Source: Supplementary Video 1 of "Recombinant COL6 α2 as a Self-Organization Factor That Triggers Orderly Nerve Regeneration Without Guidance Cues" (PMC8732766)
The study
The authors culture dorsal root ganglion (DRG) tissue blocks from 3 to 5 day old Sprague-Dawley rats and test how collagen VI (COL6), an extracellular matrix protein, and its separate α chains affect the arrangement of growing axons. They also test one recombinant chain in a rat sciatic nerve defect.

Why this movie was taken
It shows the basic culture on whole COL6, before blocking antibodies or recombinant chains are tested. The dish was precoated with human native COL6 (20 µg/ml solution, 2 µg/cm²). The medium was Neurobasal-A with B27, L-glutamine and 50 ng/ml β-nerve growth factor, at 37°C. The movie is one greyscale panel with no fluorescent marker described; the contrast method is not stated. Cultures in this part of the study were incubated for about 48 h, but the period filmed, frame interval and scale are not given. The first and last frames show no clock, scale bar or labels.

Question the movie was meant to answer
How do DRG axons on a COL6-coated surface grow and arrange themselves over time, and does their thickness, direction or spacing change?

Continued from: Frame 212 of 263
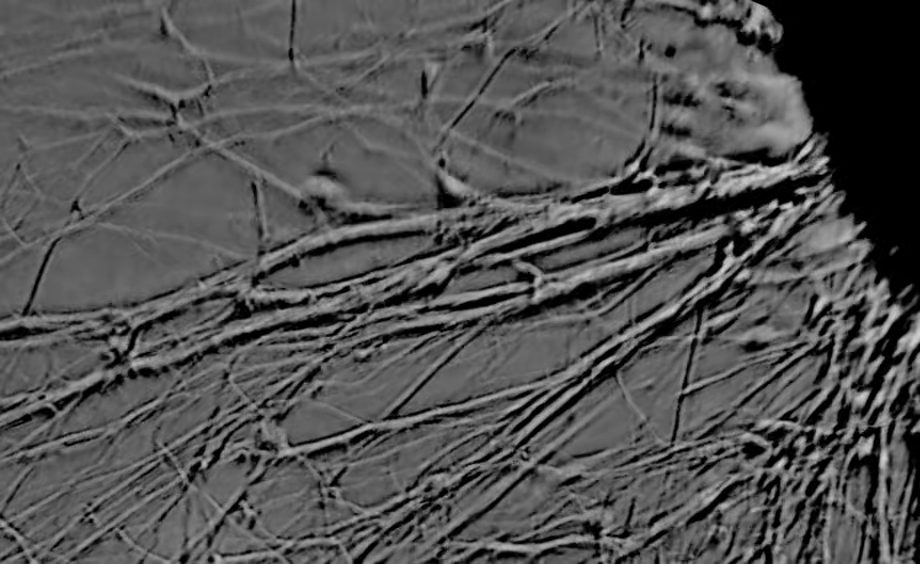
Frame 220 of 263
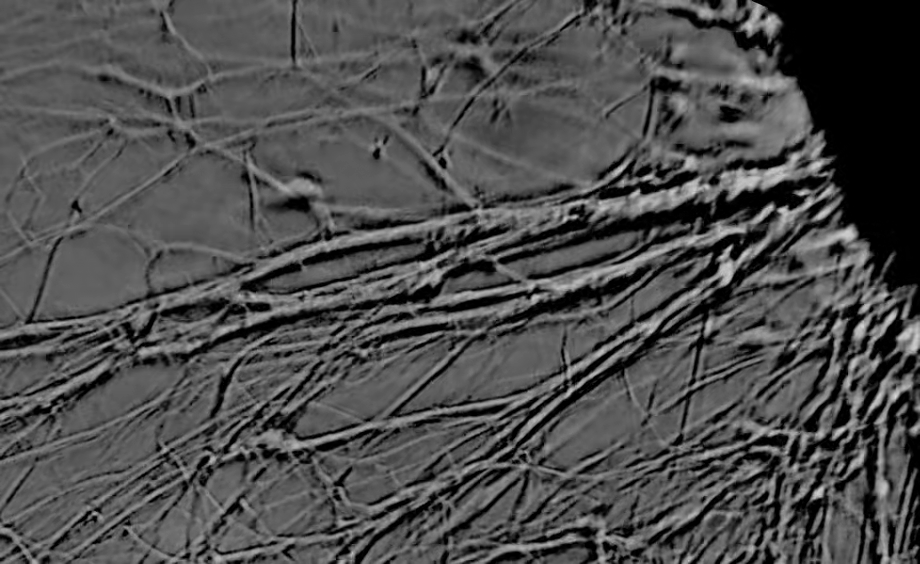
The side connections are being pulled along the main tracts or released, while the long fascicles hold. The broad-footed strand on the trunk's upper edge slides its attachment toward the ganglion, and its foot draws out into a slender oblique process running on into the upper neurites. This stepwise shift fits partial zippering under tension, or a glial process re-extending. Farther out, the short upright strand loses its triangular foot and slackens into fine neurites, so that anchorage was temporary. The kinked cross-link between the middle cables straightens and thins, as expected of a strut being stretched.

The compact body beside the upper branch rounds up, then shifts outward without dividing, again behaving like a migrating cell. A smaller body appears between it and the oblique strand; its origin is unclear. Another spreads among the uppermost neurites.

At the base, the link to the diagonal cable gradually condenses into a compact knot, either tightened axons or a cell. In the lower mesh, a steep side strand thickens, so local bundling continues.

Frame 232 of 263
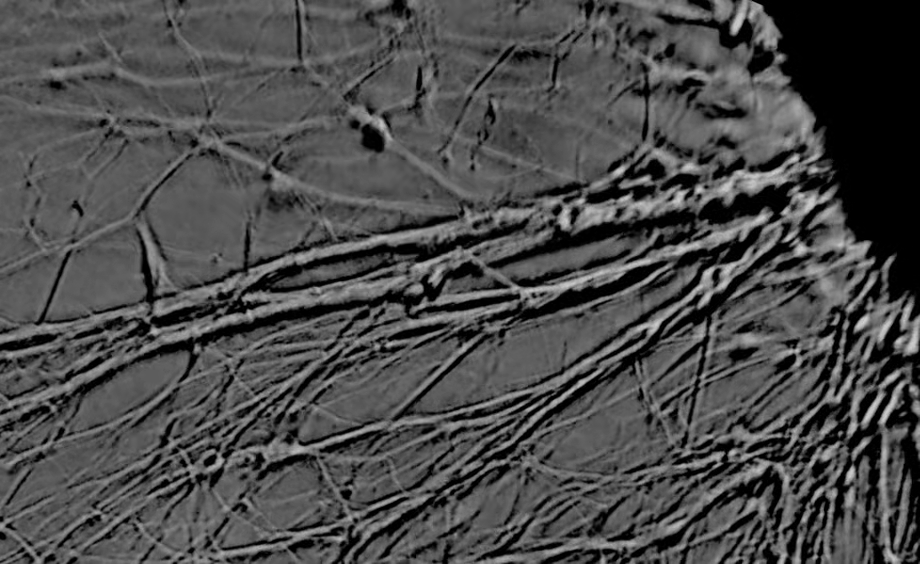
A probable Schwann cell now appears to use an axon side strand as a track. A thickening first appears where the oblique strand meets the trunk, moves steadily outward along it as a spindle, then gathers near its outer end into a compact, rounded body. This one-way travel followed by rounding fits cell migration better than a sliding axon crossing, and it favours a glial contribution to the strand's earlier broad foot over zippering alone. The older body beside the upper branch flattens away, leaving a small junction of neurites, with no sign of division.

Tension also reshapes the periphery. A thin, hooked process beside the upper branch becomes a thick, upright strut, and the neurite at its far end kinks toward it. A contracting glial process or a tightening axon link could do this.

On a middle cable, another thick knot develops, perhaps a cell. At the base, the knot on the diagonal cable opens into looped strands and shifts slightly outward, so it was not a permanent join. The main tracts stay continuous, and the trunk's lower strands settle onto the topmost middle cable nearer the ganglion than before, so the inward zippering continues.

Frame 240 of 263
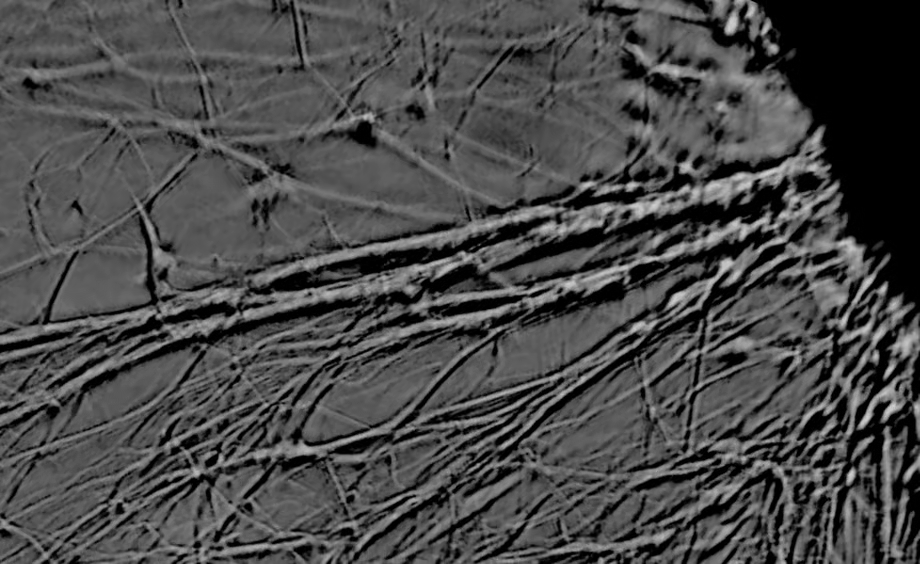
The probable Schwann cells are pausing and respreading at junctions, while the axon cables tighten between them. The cell that travelled out along the oblique strand stays at the crossing and becomes smaller and more compact, so the migration has stalled there for now. At the small junction beside the upper branch, a broad, fringed foot reappears. This revises my reading that the older body had simply flattened away: a cell probably remained and is spreading again, though splaying neurites could look similar. Farther out, the thick upright strut slims late as a triangular swelling forms at its foot, as a cell body sliding down it would do. A thinner strut nearby is lost early.

The knot on the middle cable flattens and its short cross-strand fades, while the longer oblique link between the middle cables dims but stays in place. The gap between the upper branch and the middle tract narrows, consistent with further zippering. Below, side strands bow into smooth arches that join the lower cable. At the base, the arch on the trunk's upper edge collapses and its upright process breaks into short segments, so these side attachments remain temporary, unlike the main fascicles.

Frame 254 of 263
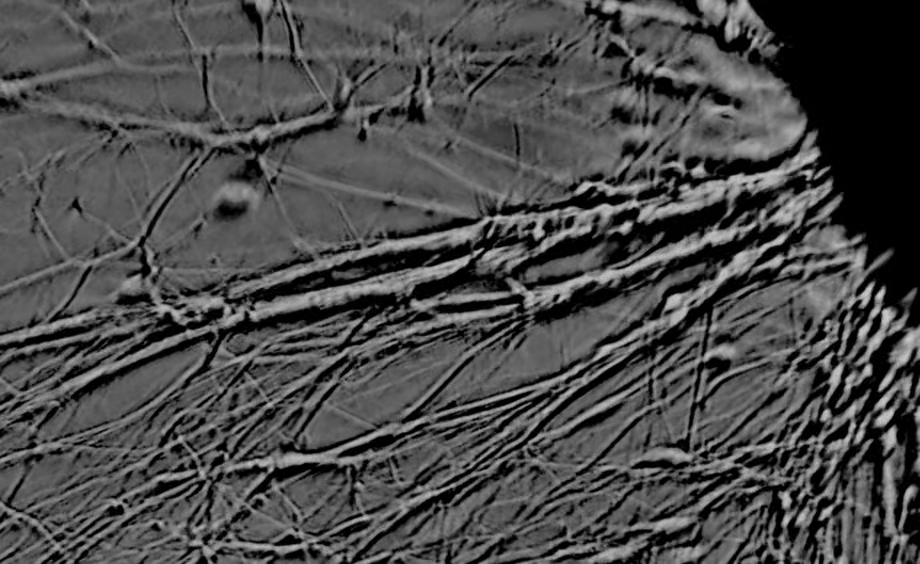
The probable Schwann cells resume moving from the junctions where they had paused, while the main fascicles hold. The cell at the upper crossing stretches outward along the neurite as a thick spindle, and by the end a stout tract reaches the next junction. Its stall was therefore a pause, probably before it re-established a leading process.

Beside the upper branch, the fringed foot gathers early into a compact body, then becomes round and bright-edged and drifts slightly outward. That supports a cell over splayed neurites. Rounding suggests weakened substrate adhesion, as in detachment, death or mitosis, but no daughters appear.

The strut's triangular swelling shortens onto the upper branch, where a knotted thickening then extends toward the ganglion, as a cell stepping onto the bundle would do. The standing oblique link between the middle cables shortens, thickens and kinks, and its upper end works loose from the cable above; either a tightening axon strand or a contracting glial process could do this. The gaps beside it stay open, so zippering there is incomplete. Near the ganglion, an elongated body becomes more compact and a thick spindle emerges late among the neurites, probably both glia, while a taut steep strand stays put.

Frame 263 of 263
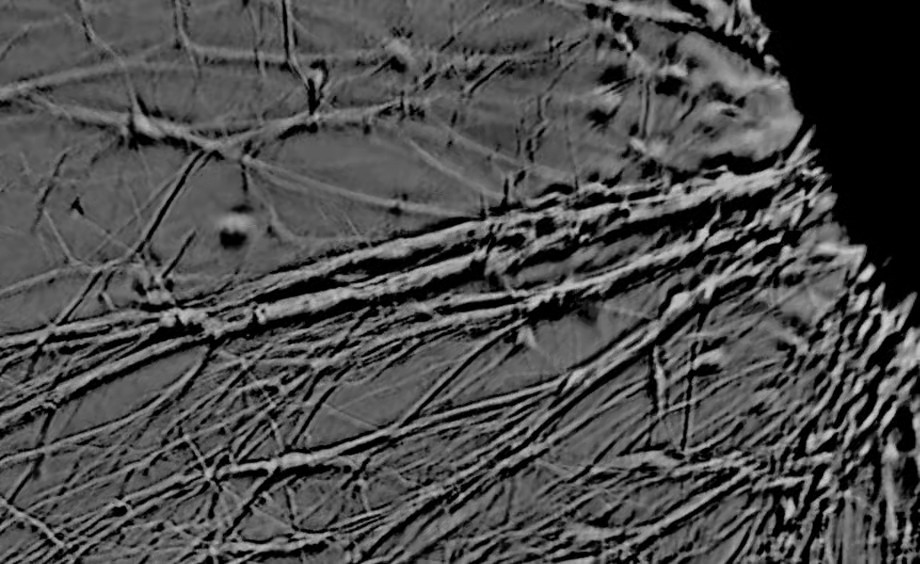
The axons end the movie in a few thick, near-parallel main fascicles, with probable glia still moving among them. The cell at the upper crossing passes the junction it had reached and stops farther out as a triangular body; the tract behind it slims, so much of that stoutness was the cell itself. The round, bright-edged body loses its obvious link to the junction without respreading or dividing, making detachment or death more likely than mitosis.

Between the middle cables, the kinked link thins to fine remnants and the gap beside it narrows, but a long slit toward the ganglion stays open, so zippering remains incomplete. Near the ganglion, a star-shaped focus briefly pulls radiating strands together above the trunk, then collapses, while a second steep strand thickens beside the taut one.

Over the movie, bundling thickens the main tracts and turns crossed neurites into mostly parallel ones. Fine crossings persist, and bare substrate shrinks overall as new neurites fill it. Axon-axon adhesion, pulling and glia probably contribute, but without an uncoated control, this movie cannot assign the pattern to COL6.

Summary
Severed neonatal sensory neurons regrew axons over COL6, presumably sustained by NGF. Their layout reflects competing grips: growth cones on matrix, axons on one another. No clock is given, so times are frame numbers.

At frame 1, cables left the ganglion, several ending in frayed tips, with curved thin neurites and bare substrate beyond. By frame 53, the tips had advanced together and two neighbouring cables had joined into a stout trunk, as expected of zippering by axon-axon adhesion. Between frames 53 and 161, the trunk's upper branch spread, tightened, retreated and then joined an existing tract. From about frame 120 the trunk's lower branch swung onto the middle cables; their junction first moved outward, then, from about frame 161 to 230, toward the ganglion. From frame 200 the upper branch followed, narrowing its gap to the middle tract to about half without closing it.

Bodies that are probably Schwann cells were moving from the start: one settled on the future trunk by frame 29 and sat at its fork to about frame 90. From frames 80–100 several moved along neurites, paused at junctions and respread. By frame 263 a few thick, near-parallel fascicles dominated, while fine crossings and a dense basal mesh persisted.

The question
On COL6, the axons advanced as groups and their main tracts fused into thicker, straighter fascicles running outward from the ganglion. Direction changed most clearly and earliest: in the main outer field neurites became largely parallel by frame 53 and stayed so, with a slight late decline; the lower periphery aligned later. Thickening was modest and uneven: the thickest tenth of profiles in the main outer field widened by about a third between frames 53 and 263, the inner region was thickest near frames 185–200, and the lower periphery changed little. Fusion of main tracts did not leave fewer neurites overall: profiles per transect of the main outer field about doubled by frame 135, then stayed near that level. Gaps between merging cables closed and bare substrate shrank.

The movie answers the descriptive question partly. Individual axons cannot be resolved, so thickness could reflect merging, added axons or glia. Brief loss of focus at frames 171–173 and a jump at frames 194–195 make changes there unreliable. Without scale or timing, rates and diameters are unavailable. Without an uncoated or other-matrix control, COL6 cannot be assigned as the cause.

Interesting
1. Bundling is dynamic and reversible. Side joins loosened (frames 119–135, 220–240), and the trunk, compact from about frame 50, gave up strands to the middle cables after about frame 175. In olfactory axon cultures, adhesion zips shafts and tension unzips them (PMC5478281). Here the ganglion's edge creeps outward, which might ease tension and favour zippering; that is a guess. Blocking L1 or NCAM, or cutting cables by laser and measuring recoil, would test it.

2. Probable Schwann cells use side strands as tracks and pause at junctions (frames 220–263). One sat with a process strapped across the trunk where its compact part ended (frames 72–86), and compact stretches of a middle cable lengthened as a body moved (frames 103–135). Glia might gather axons or merely follow them. Migration is likely; identity and function are uncertain. S100 or Sox10 labelling, live reporters and glial depletion would test this.

3. The upper branch retreated after passing a curved neurite (frame 148), then ran along it (frame 161). An existing axon may offer better hold than COL6. The sequence is fairly clear, the mechanism a guess. Growth-cone imaging with integrin or axon-adhesion blockade could separate these grips.

